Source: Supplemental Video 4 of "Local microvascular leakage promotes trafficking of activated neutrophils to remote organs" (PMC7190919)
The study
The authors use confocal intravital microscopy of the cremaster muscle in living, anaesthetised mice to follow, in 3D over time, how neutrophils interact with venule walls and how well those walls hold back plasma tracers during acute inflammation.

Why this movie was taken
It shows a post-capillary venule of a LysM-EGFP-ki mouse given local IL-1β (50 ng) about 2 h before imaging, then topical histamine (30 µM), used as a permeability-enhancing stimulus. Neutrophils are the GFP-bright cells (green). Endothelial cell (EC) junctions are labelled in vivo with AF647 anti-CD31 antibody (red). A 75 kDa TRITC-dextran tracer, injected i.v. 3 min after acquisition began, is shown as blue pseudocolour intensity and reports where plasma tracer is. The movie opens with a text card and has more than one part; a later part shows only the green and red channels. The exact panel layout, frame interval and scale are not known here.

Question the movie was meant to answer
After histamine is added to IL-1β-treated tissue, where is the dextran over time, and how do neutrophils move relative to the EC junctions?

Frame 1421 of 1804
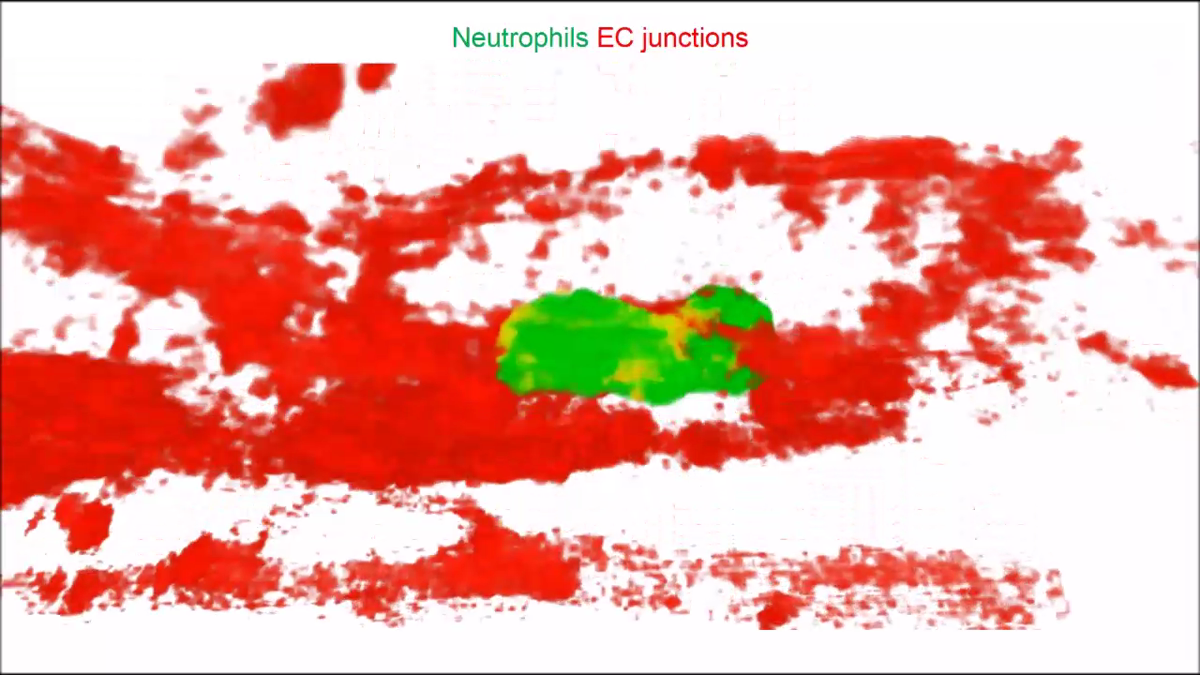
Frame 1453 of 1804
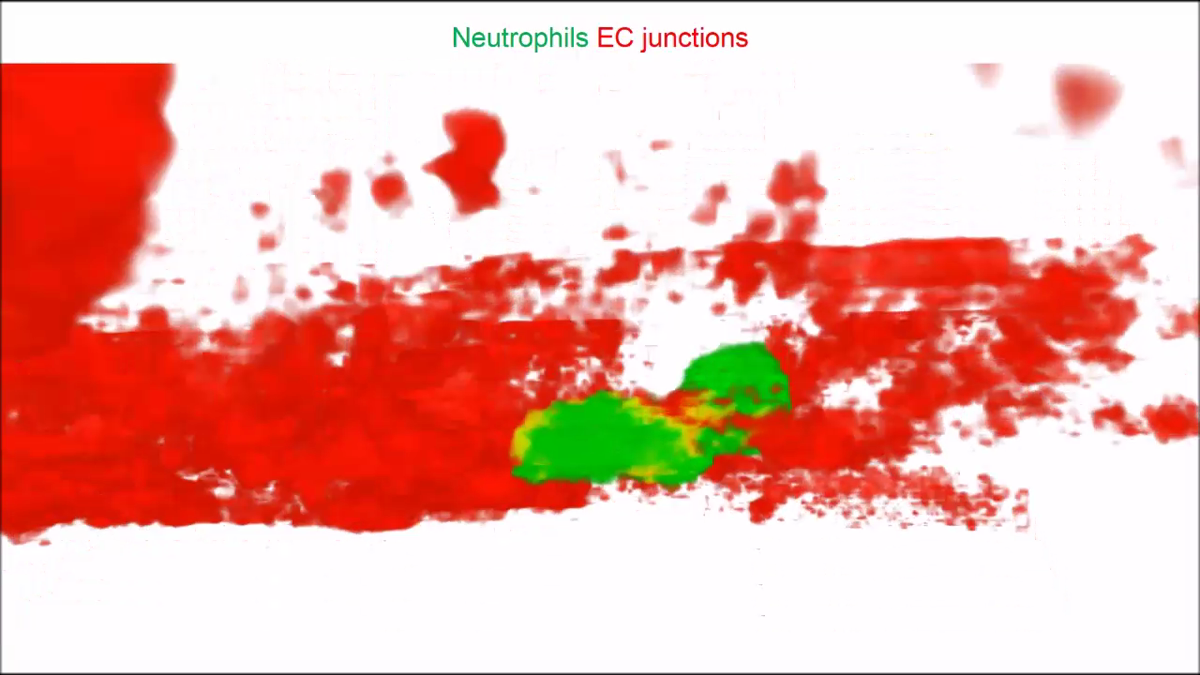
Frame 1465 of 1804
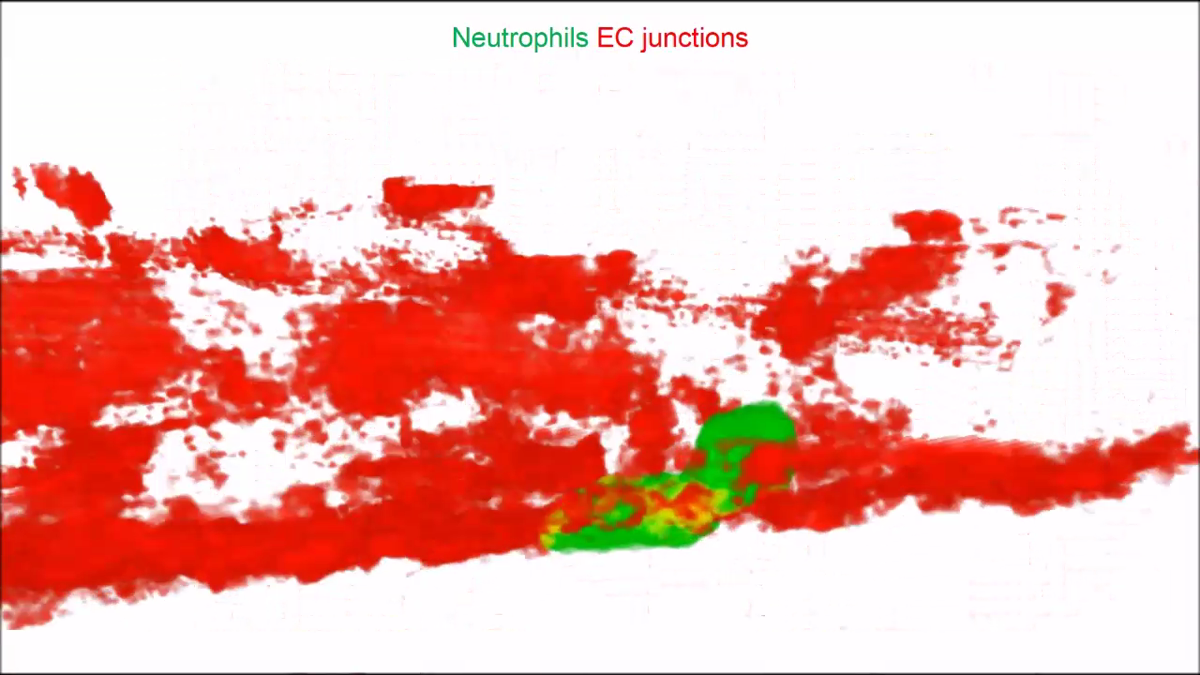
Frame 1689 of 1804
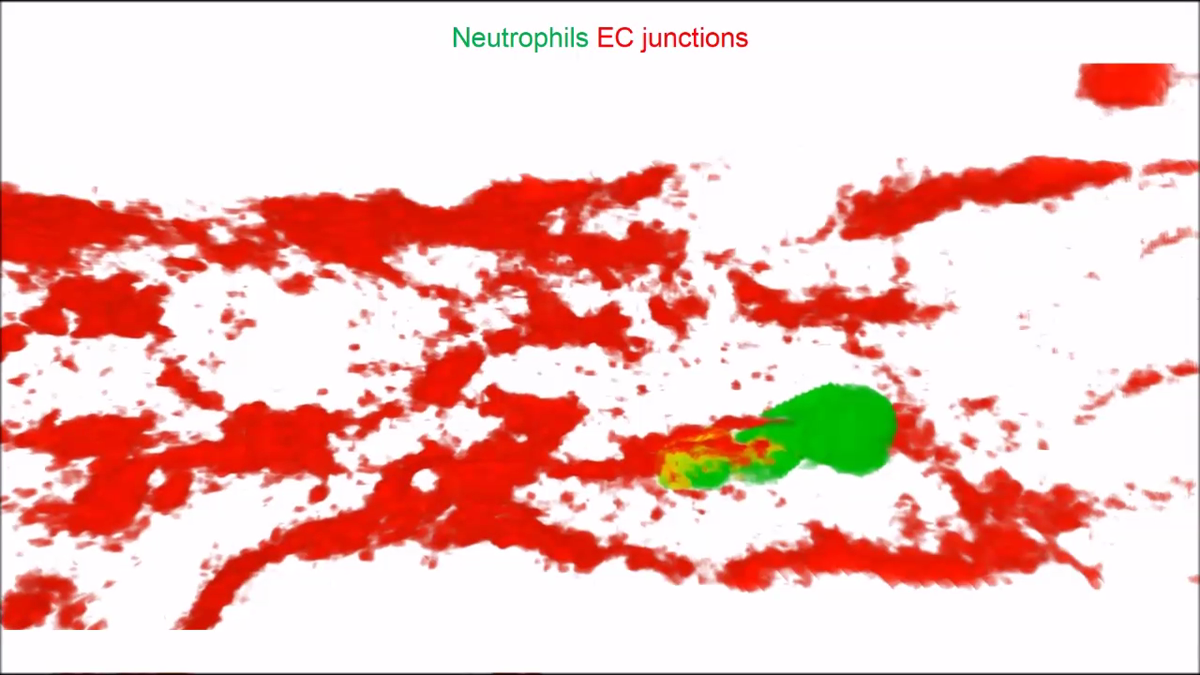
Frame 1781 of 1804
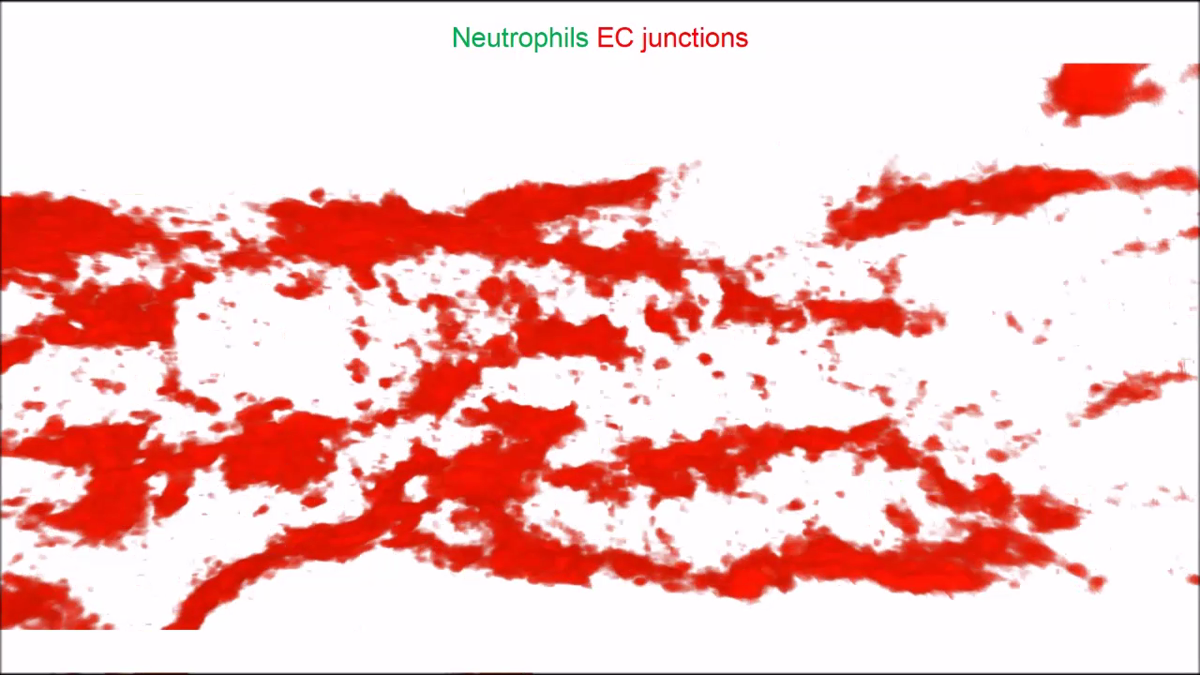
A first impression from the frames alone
A neutrophil first extends outward beneath the endothelium, then reverses and withdraws completely toward the probable lumen. Seen: at 1526-1577 the CD31-covered lobe broadens and the exposed lobe shrinks. By 1628-1730 the covered lobe dwindles to a tail while the exposed lobe regrows, and at 1781 the cell is gone. The CD31 mesh barely moves, so these are real shape changes. The outward extension matters because the cell was not simply stuck before returning; it seems to have switched direction part-way through. Inference: the sequence starts at the 8:36 volume, so if volumes are about a minute apart the switch falls near the interstitial dextran peak at 12-13 min. A change in chemokine gradient caused by leak could then have triggered it. One cell cannot show cause.

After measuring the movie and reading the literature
White blood cell pokes through vessel, then retreats
In one inflamed, leaky mouse venule a single neutrophil that is already halfway through the vessel lining pulls back toward the blood side over about nine minutes, probably after first shifting slightly further outward, a behaviour the source paper already describes and draws.

First, what could not be shown. Whether leak caused this reversal is untested: it would need unfiltered 3D volumes, many straddling cells and leak-blocked controls. Everything below is one author-selected cell in one movie.

The retreat is real. The last part of the movie advances in steps, giving 13 imaging volumes with the neutrophil and then none. Rotation shows its two lobes on opposite faces of the CD31 layer; with the caption's direction, the covered lobe is beneath the endothelium. The covered share of the cell falls from 0.73 to 0.11, and in 9 of 9 threshold settings the curve has the same shape. Relative to the local junctions, the covered tip withdraws about 185 pixels, leaving a rounded body with a thin tail.

The earlier outward phase is less secure. In its favour, the exposed lobe halves and the covered share rises from 0.52 to about 0.7 for four volumes. Against it, after registration the tip advances in one volume only, by 25 pixels, and then returns to or behind its start. The covered lobe's area gain is inside the 20-30% jitter, and total area nearly halves by the end, so exchange of volume is not demonstrated. I put a real outward shift of the body at about 0.6.

Loss of the cell at 1781 does not alone prove re-entry into blood. In Video 3 the isosurface is blanked with no new volume and later returns. Here the loss comes with a new volume, so exit within about a minute is likely but inferred.

The reader's clock holds: the start matches the 8:36 volume and volumes are about 57 s apart, so decline sets in around 12:24-13:21. The dextran peak does not: tissue signal is a broad plateau from 8:36 to about 17 min.

The source paper already states that such cells extend protrusions, retract and return to blood, draws it in Figures 1D, 7C and 10, and tests leak and CXCL1 at group level. Out-and-back appears in Videos 3 and 6 but not in Video 2 (2 of 3 opened). Aborted and reverse transmigration are also described in PMC6303217 and PMC8284598. What remains is a possible brief outward shift in one cell that the caption omits.

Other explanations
1. The outward phase is segmentation, z-blur or foreshortening and only the withdrawal is real. For: no sustained tip advance, 20-30% area jitter. Against: exposed lobe halves and covered fraction stays high for four volumes in 9 of 9 settings. 0.4 for the outward phase only.
2. Two neutrophils merged in one isosurface, the sub-EC one leaving. For: total area nearly halves while the exposed lobe ends at its starting size. Against: continuous neck, and a tapering tail attached to the last volume. 0.06.
3. Sides reversed, cell leaving to tissue. Against: opposite-view rotation, caption, sudden loss. 0.03.
4. Disappearance is the isosurface being switched off. For: in Video 3 the cell is blanked between frames 421 and 441 with no volume change and later returns. Against: here loss coincides with a new volume. 0.15; raw data not available. It affects only the exit, not the retraction.
5. Reversal unrelated to leak. Not excluded for this cell; at group level rTEM is below 5% with IL-1beta alone.

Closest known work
Nearest: PMC7190919 (the source, opened): same extension-then-retraction in text, Figs 1D and 7C, Videos 3 and 6. Left over: only that this one pre-straddling cell may shift outward for about three volumes before reversing.
PMC6303217 (passages opened): 'aborted TEM' under CXCL2 blockade, extended then retracted with re-entry to blood, and rTEM under CXCL1 blockade; TNF model.
PMC8284598 (passages opened): rTEM defined as partial or full TEM, then retraction and re-entry; Video S2 shows out then back; aged mice.
PMC4504024 (passages opened): rTEM driven by LTB4, elastase and JAM-C loss; different mechanism.

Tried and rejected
Sustained advance of the covered tip: tested by local CD31 registration and not found; one volume only.
Absolute covered-lobe area as proof of extension: within jitter.
Alignment of the switch with a dextran peak at 12-13 min: no such peak; plateau in three regions.
Volume conservation: not measurable from one projection; area nearly halves.
Following this cell in part 1: not possible by eye, hidden by crowding and then dextran.
Automatic lobe fraction in Video 3: noisy, 0.36-0.60 then mostly 0.07-0.20 with one value of 0.39; only the images are relied on.

